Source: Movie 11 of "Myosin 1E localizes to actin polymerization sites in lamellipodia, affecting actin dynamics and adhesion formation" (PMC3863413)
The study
The authors express fluorescent full-length or truncated Myosin 1E, a long-tailed, membrane-binding actin motor, in cells spreading on fibronectin, and ask what it does in lamellipodia and cell-matrix adhesions.

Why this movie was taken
It is one of a set comparing constructs. Cells, most likely mouse embryonic fibroblasts (RPTPα+/+), express EGFP-Myosin 1EΔTH3, which lacks the C-terminal SH3 (TH3) domain. Green is the EGFP-tagged protein and also shows the cell outline. The picture appears to be a 2 × 2 arrangement of separate fields. Filming began about 30 min after attachment to a fibronectin-coated surface, with a 20× objective, one image every 2 min for 1 h; the printed clock runs from 0 to 60 min. Scale bar 10 µm.

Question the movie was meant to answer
How do the outline, spread area and edges of cells expressing this construct behave over an hour?

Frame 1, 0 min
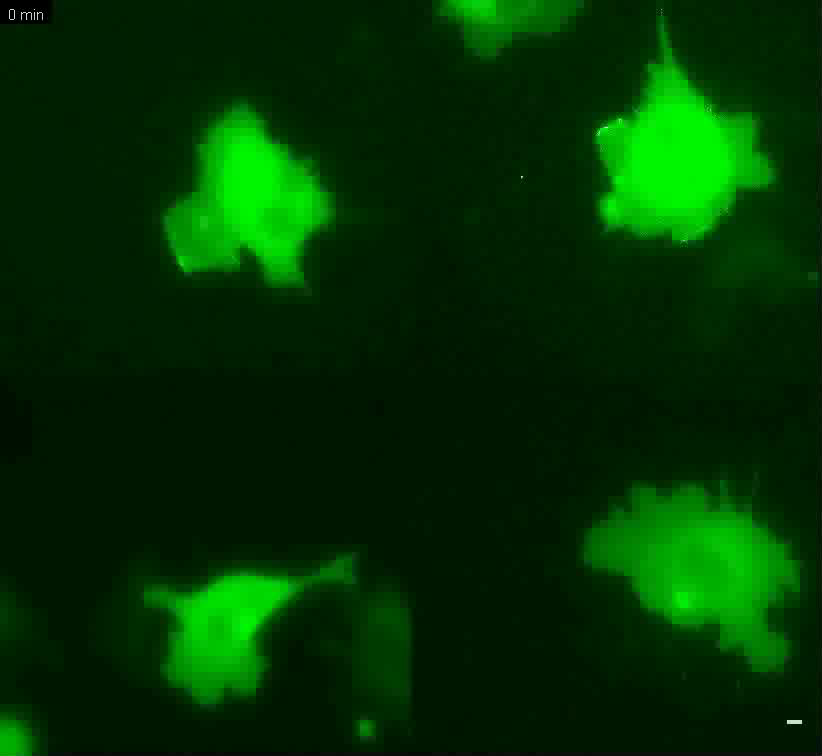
These fibroblasts are spreading on fibronectin. Integrins grip the matrix while branched actin, nucleated by Arp2/3, pushes out thin lamellipodia; new adhesions stabilise some protrusions, and actomyosin contraction pulls back others. Myosin 1E normally links this actin to the plasma membrane: its motor head binds filaments, its TH1 tail domain binds acidic phospholipids, and its SH3 domain recruits proline-rich partners, which in other work include dynamin and the WIP/N-WASP and CARMIL actin regulators. The expressed protein lacks that SH3 domain but should keep its motor and membrane-binding regions, so the movie tests how cells spread and move their edges when the motor is present without those contacts. Endogenous Myosin 1E may still be working alongside it.

About 30 min after attachment, the cells are already well anchored and spread but have no consistent front-rear polarity. Several extend broad lobes in different directions, separated by concave edges that are probably under tension between adhesions. Two also have long, narrow processes, which could be retracting tails or early extensions. EGFP-Myosin 1EΔTH3 fills the cell bodies, strongest where the cells are probably thickest, with small enrichments at a few lobe margins. One frame cannot say which edges are advancing.

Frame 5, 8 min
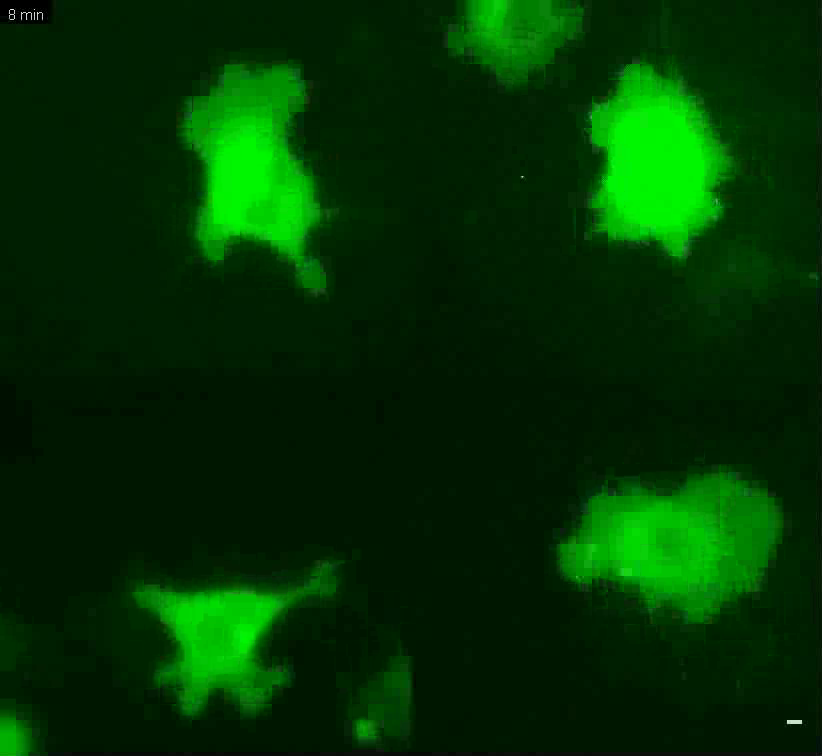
These cells are redistributing their protrusions rather than simply spreading outward: lobes form and withdraw within a few minutes while three of the four bodies barely move. That speed fits bursts of Arp2/3-driven actin assembly whose lamellipodia collapse where adhesions fail to mature, though neither actin nor adhesions are marked here.

The lower-right cell pushes a broad lobe upward by 2 min and loses its tail by 4 min, and its nucleus shifts about 25 µm away from the lost tail by 6 min, as expected if contraction draws the body forward once the rear lets go. It then withdraws the upper lobes as a wide new one grows on its right, over the former rear. The upper-left cell gives up its left lobe while extending an upper one, and its opposite edge arches between two points that are probably still anchored, an early hint of front-rear polarity. Its upper-right neighbour withdraws its long process, settling that one as a retracting tail; the lower-left cell's long process persists while its lower lobe splits in two.

So protrusion continues with EGFP-Myosin 1EΔTH3 present, but whether this turnover is abnormal needs the other constructs.

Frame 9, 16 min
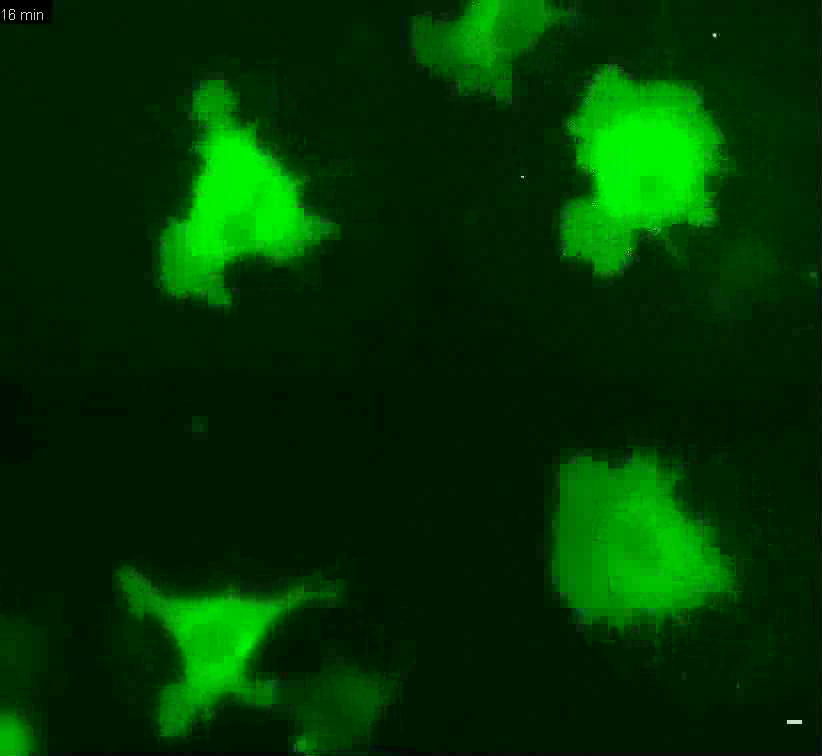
The cells are still exploring and have not committed to a direction: protrusive activity shifts around the edge faster than any one front can become established. The lower-right cell shows this best. By 10 min its left end shrinks to a spike while a lower lobe grows. By 14 min lobes have formed above and below its concave left edge and its right side tapers, and by 16 min a broad, thin sheet fills that concavity, reversing its apparent front. Local Rac-driven actin assembly on one side with RhoA-driven contraction on the other could produce this, though neither is reported here.

The upper-left cell withdraws its upper lobe and sprouts lobes from its arched edge, so its hint of polarity did not last. Its upper-right neighbour replaces a lower lobe with one further left, leaving a thin strand, probably a retraction fibre.

The lower-left cell remodels its lower lobes and keeps its long processes with a taut edge between them. The tip of the right process spreads into a pad by 12 min, but between 14 and 16 min that pad collapses to a thin spike whose end stays in place. Its grip has probably shrunk to a small attachment still resisting tension, so this anchorage may be weakening.

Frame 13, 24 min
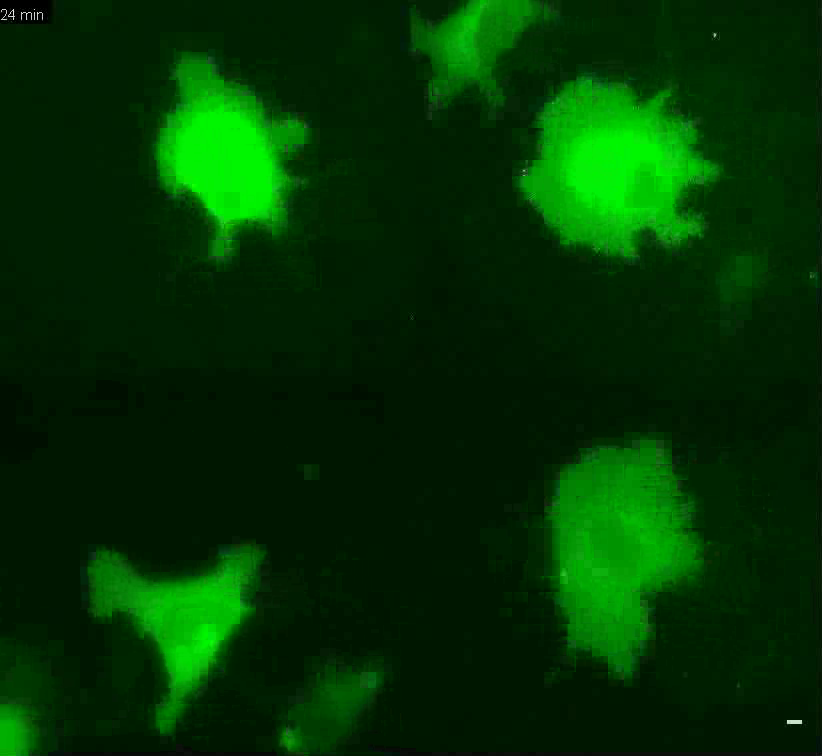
The cells can now build broad fronts and move their bodies behind them, but most of those fronts still do not last. The upper-left cell drops its side spike, opens a wide, thin fan over its top and left by 20 min, then withdraws its lower lobe as the body shifts up by roughly 20 µm. By 24 min the fan has largely gone and small lobes sprout again, one at the former rear. Rear contraction and the forward shift of the body probably consumed the fan as its own actin assembly faltered.

Its upper-right neighbour holds polarity better: its left lobes fuse into one lamella that persists from 20 min, while the opposite edge becomes jagged, as expected of a retracting margin. In the lower-right cell the left sheet first gains about 40 µm more by 20 min and the nucleus follows by roughly 10-15 µm; the sheet then gives way to a downward lobe, leaving the cell elongated across its former direction of travel.

The lower-left cell reels in its thinned right process by about 25 µm between 16 and 18 min, as a new lobe grows beside it, and has lost it by 24 min. Contraction probably overcame the small attachment left when the tip pad collapsed.

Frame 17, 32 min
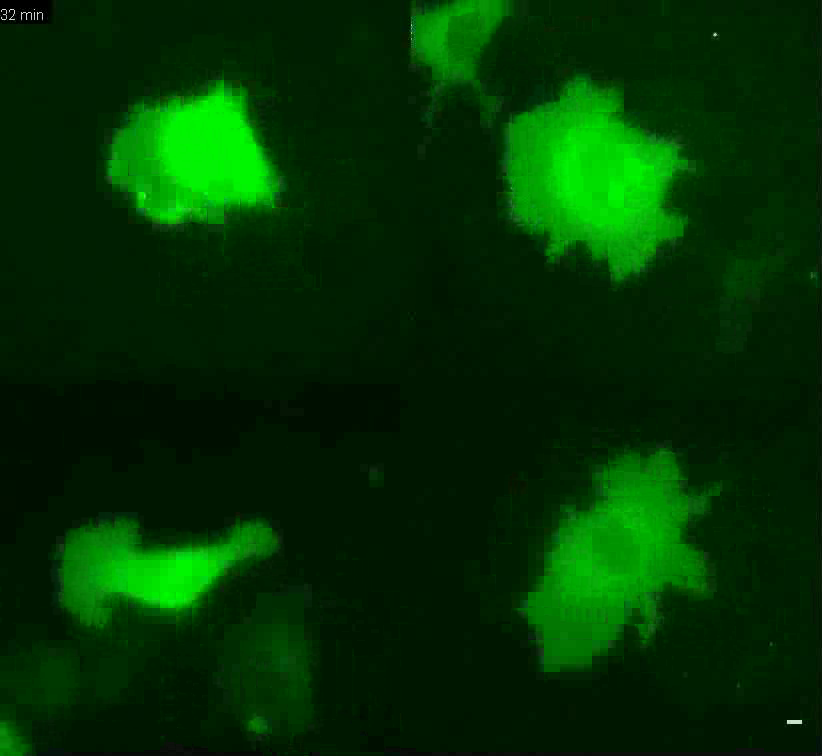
Tail release and front growth now work together in some cells. The lower-left cell shows this best: its lower process thins to a thread by 30 min and is gone by 32 min, as the body recoils into a compact bar. Slow thinning then abrupt loss suggests contraction loaded a shrinking rear attachment until it gave way. The covered area hardly changes, so the cell has moved its spread area forward rather than rounded up; the body's brighter EGFP probably reflects local thickening rather than recruitment. Its left lobe meanwhile broadens into a lamella opposite the right-hand lobe that replaced its earlier long process.

The upper-left cell sprouts short lobes until 28 min, then opens a thin left fan while its lower processes withdraw and its right edge straightens under probable tension. Bright patches on the fan's lower margin could be ruffles or local EGFP-Myosin 1EΔTH3 enrichment.

Its upper-right neighbour stays polarised: its front slips back slightly at 26 min, then advances again as the rear withdraws, carrying the cell about 15 µm left. The lower-right cell drops its lower lobe, fans left by 28 min, then swings that front down-left around a nearly stationary nucleus, leaving jagged, probably retracting points on its right.

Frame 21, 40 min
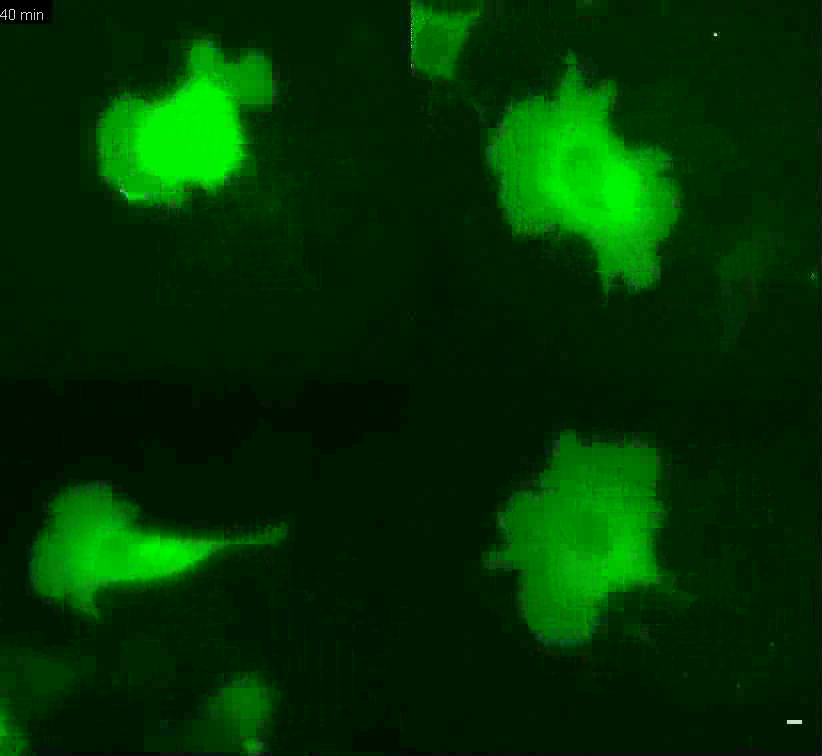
The lower-left cell now moves as a classic polarised fibroblast, with its front advancing while its rear stays gripped. Its left lamella gains about 15-20 µm in 8 min and the body follows, but the tip of its right process hardly moves, so the process is drawn from a blunt lobe into a thread. The rear adhesion is probably still holding against rising tension, the state that preceded release of its lower process.

The others keep resetting. The upper-left cell's fan narrows by 34 min and is gone by 36 min as lobes sprout at opposite ends; its lower-right lobe then withdraws, the body shifts left, and by 40 min a fan reopens beside two upper lobes. In the lower-right cell a left sheet replaces the down-left front, and the nucleus then follows, leaving faint, probable retraction fibres.

The upper-right cell's polarity weakens: the notches in its jagged rear fill into a rounded lobe opposite the left lamella, pinching a waist between them. The lamella first slips back, then re-extends beyond its earlier position, while the rear's outer limit does not advance over the interval. The rear lobe therefore slows the cell, to about 6 µm, without reversing it.

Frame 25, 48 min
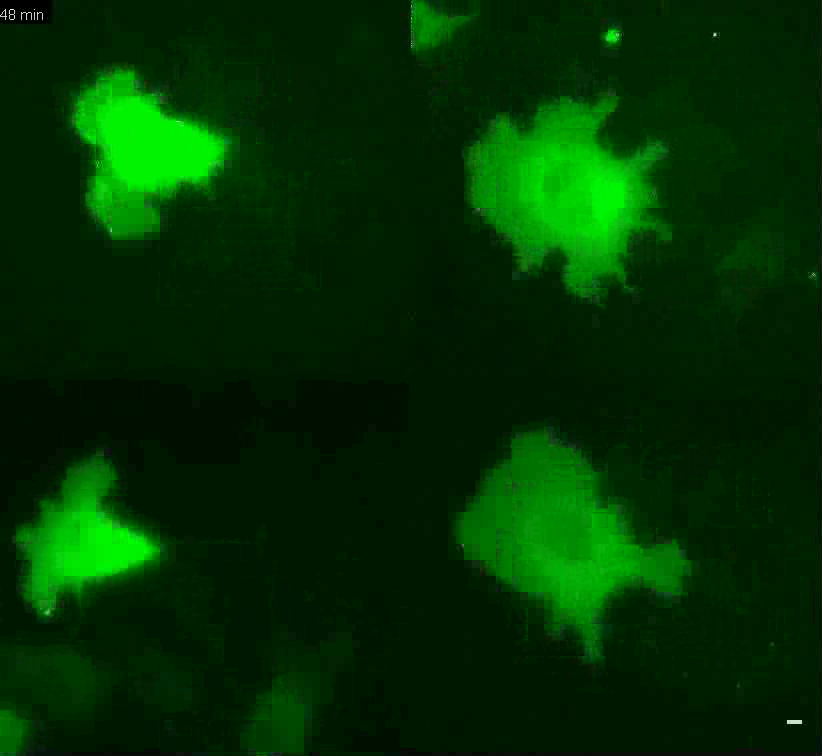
The lower-left cell's rear grip gives way, supporting the loaded-adhesion idea: the process tip creeps inward about 25-30 µm by 46 min, then the rear recoils about 50 µm within 2 min, leaving a faint trail, probably a retraction fibre. Gradual slip then abrupt release suggests contraction first dragged or peeled the rear attachment, then broke it. Its front had begun dividing into upper and lower lobes before that release, so losing the tail did not cause the split.

In the upper-right cell, the left front wins for now: it advances roughly 15 µm as the waist fills and the rival lobe shrinks into spikes, probably still held at adhesions.

The upper-left cell drops its upper lobes, briefly extends one right, then grows two on its left side while its right end tapers. The lower-right cell swings its long axis almost 90° between 44 and 48 min, around a nearly stationary nucleus, and builds a broad upper-left sheet; a right-hand lobe that first appears at 46 min is still present at 48 min.

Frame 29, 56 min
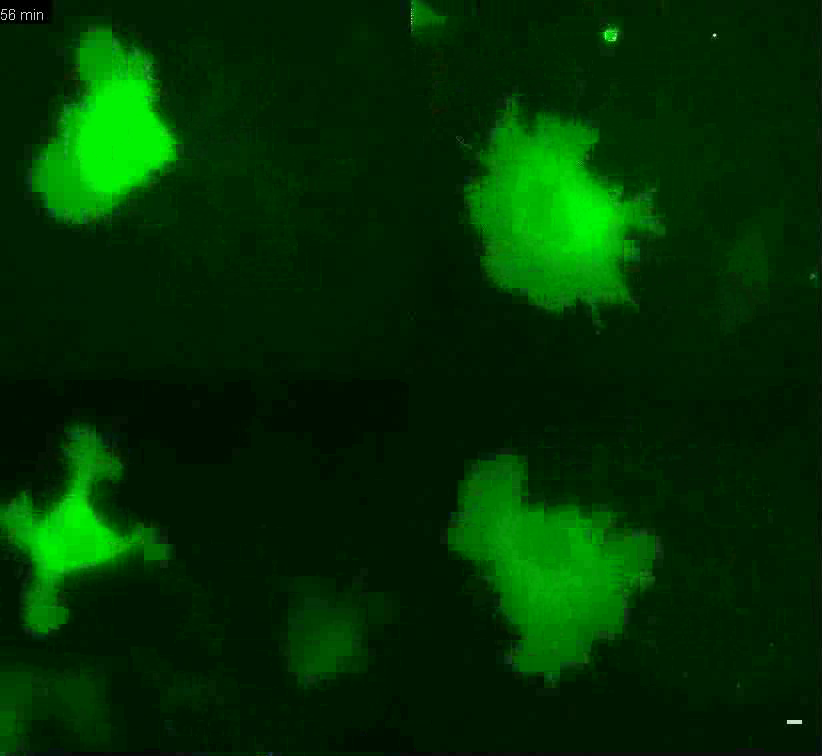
Losing a tail does not commit these cells to a front, and the lower-left cell shows why. Its released rear shortens further by 50 min, then sprouts a new protrusion from the same place. By 56 min the body is a compact star with four arms, their tips spreading into pads and the edges between them concave. Protrusion probably continues wherever a tip grips fibronectin, while contraction draws in the margins between; freed rear membrane can evidently become protrusive again within minutes.

The upper-left cell spreads a left fan by 52 min that narrows by 54 min. Its right tip gives way in steps: it shortens by about 10 µm by 50 min, holds until 52 min, then retracts again, about 20 µm of it in the last 2 min, as a lower-left fan and an upper lobe open. That pattern suggests an attachment that slips before it releases. In the upper-right cell, the winning left front stalls, and a broad lamella fills the notches along its lower-left margin. The lower-right cell drops its right lobe and lower tail by 50 min, rounds up its outline, and becomes three-lobed by 56 min.

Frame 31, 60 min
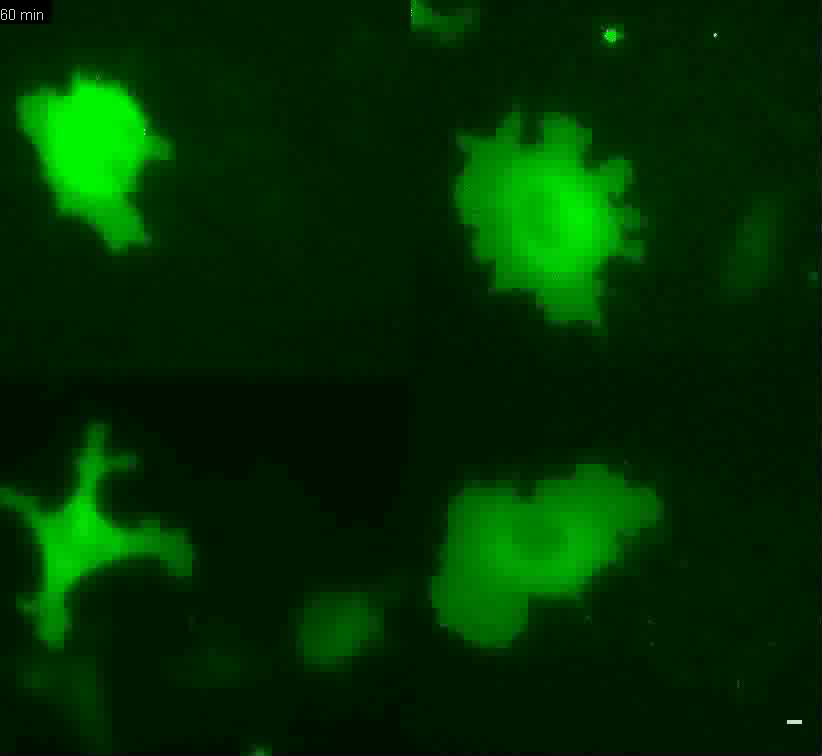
After an hour, these cells still form and withdraw lobes within minutes, and none has settled on a lasting front. In the lower-right cell, the lower lobe retracts about 30 µm by 58 min as a lower-left sheet and an upper-right lobe grow; the upper-left lobe then collapses, reorienting the cell around a nearly stationary nucleus. Local actin assembly and contraction have probably switched sites with little movement of the body.

The upper-left cell loses its lower-left fan by 58 min, then its upper lobe, while extending new lobes elsewhere. The upper-right cell's lower-left lamella breaks into short lobes and blunt lobes appear along its former rear, so its outline is now nearly unpolarised. Even so, its left edge still gains about 7 µm while its right edge withdraws about 14 µm, so it continues to creep left. The lower-left cell lengthens its right arm by about 15 µm as other arms narrow, probably under tension between gripping tips.

Protrusion, retraction and occasional body movement therefore continue with EGFP-Myosin 1EΔTH3, but endogenous Myosin 1E may contribute, and only the other constructs can show whether losing TH3 causes this instability.

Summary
These fibroblasts move by competition among protrusions. Known machinery would explain this: Arp2/3-driven actin extends lobes, integrin adhesions hold some, and actomyosin contraction withdraws the rest. None of these is marked here. From 0 to 16 min, lobes appear and vanish within minutes around already spread cells; the lower-right body is the first to shift, as its tail is lost. From about 18 to 40 min, broad fans form on several cells and bodies follow, but most fans collapse. The lower-left cell loses its lower process at 30-32 min, then its long tail at 46-48 min after gradual slippage, as expected if tension breaks a weakening rear attachment. That rear protrudes again by 56 min, and the cell becomes a four-armed star. Transient fronts and abrupt tail retraction are usual in fibroblasts (PMC10881163).

All four bodies end roughly 90-115 µm from their starting points by the printed scale, mostly after 16 min in three of them. The upper-right cell travels most directly. Absolute distances are uncertain: similar nuclei in the companion movies, also taken at 20×, carry quite different scale bars, and control mouse fibroblasts elsewhere average about 0.44 µm/min (PMC7407199), well below these speeds.

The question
Cells expressing EGFP-Myosin 1EΔTH3 remodel their outlines strongly without spreading further. Each replaces about 8-20% of its area every 2 min, yet final areas stay within about 15% of the start, with no shared increase. Edges vary from broad sheets (lower-right, 16 and 48 min) to lobed margins (upper-right, 48 and 60 min) and concave edges between arms (lower-left, 60 min). In the paper's matching movies, cells expressing paxillin or full-length Myosin 1E replace about 1-3% per 2 min and mostly overlap their starting outlines, and tail-only (TH1+2+3) cells about 1-7%. After an hour the ΔTH3 cells overlap their starting footprint by 15% or less. This fits less stable edges and attachments when TH3 is missing. But only a few chosen cells per construct are shown, expression differs, endogenous Myosin 1E may act, and adhesions are unmarked here, so the cause is not established. Low resolution prevents judging enrichment at edges or adhesions.

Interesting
1. All four cells travel the same way despite changing fronts. A faint object beside the upper-right cell stays almost in place, and a neighbour of the lower-left cell moves left and then back, arguing against simple stage drift in those fields. A shared cue, field selection or chance could explain it. The displacement is clear; its cause is not. Track many cells with fixed beads, and rotate the dish.

2. The lower-left cell's released rear protrudes again within about 4-8 min. Retraction may free membrane, or relieve tension that suppressed Rac. I am confident of the sequence, unsure of the mechanism. Image a Rac biosensor and a tension probe, and cut tails by laser.

3. Gain and loss nearly balance: the lower-right cell exchanges about 20% of its area every 2 min, but its total varies by only about 2%. Limited membrane may make lobes compete, or protrusion may trigger contraction elsewhere; in other cells Rac-driven protrusion raises membrane tension and activates Rho at the opposite side (PMC13279283). The balance is clear, the coupling a guess. Induce one lobe with light-activated Rac and time retraction elsewhere. The upper-right cell's dimming needs no such explanation: between 16 and 32 min its total signal falls about as much as the lower-right cell's, so bleaching is likely.

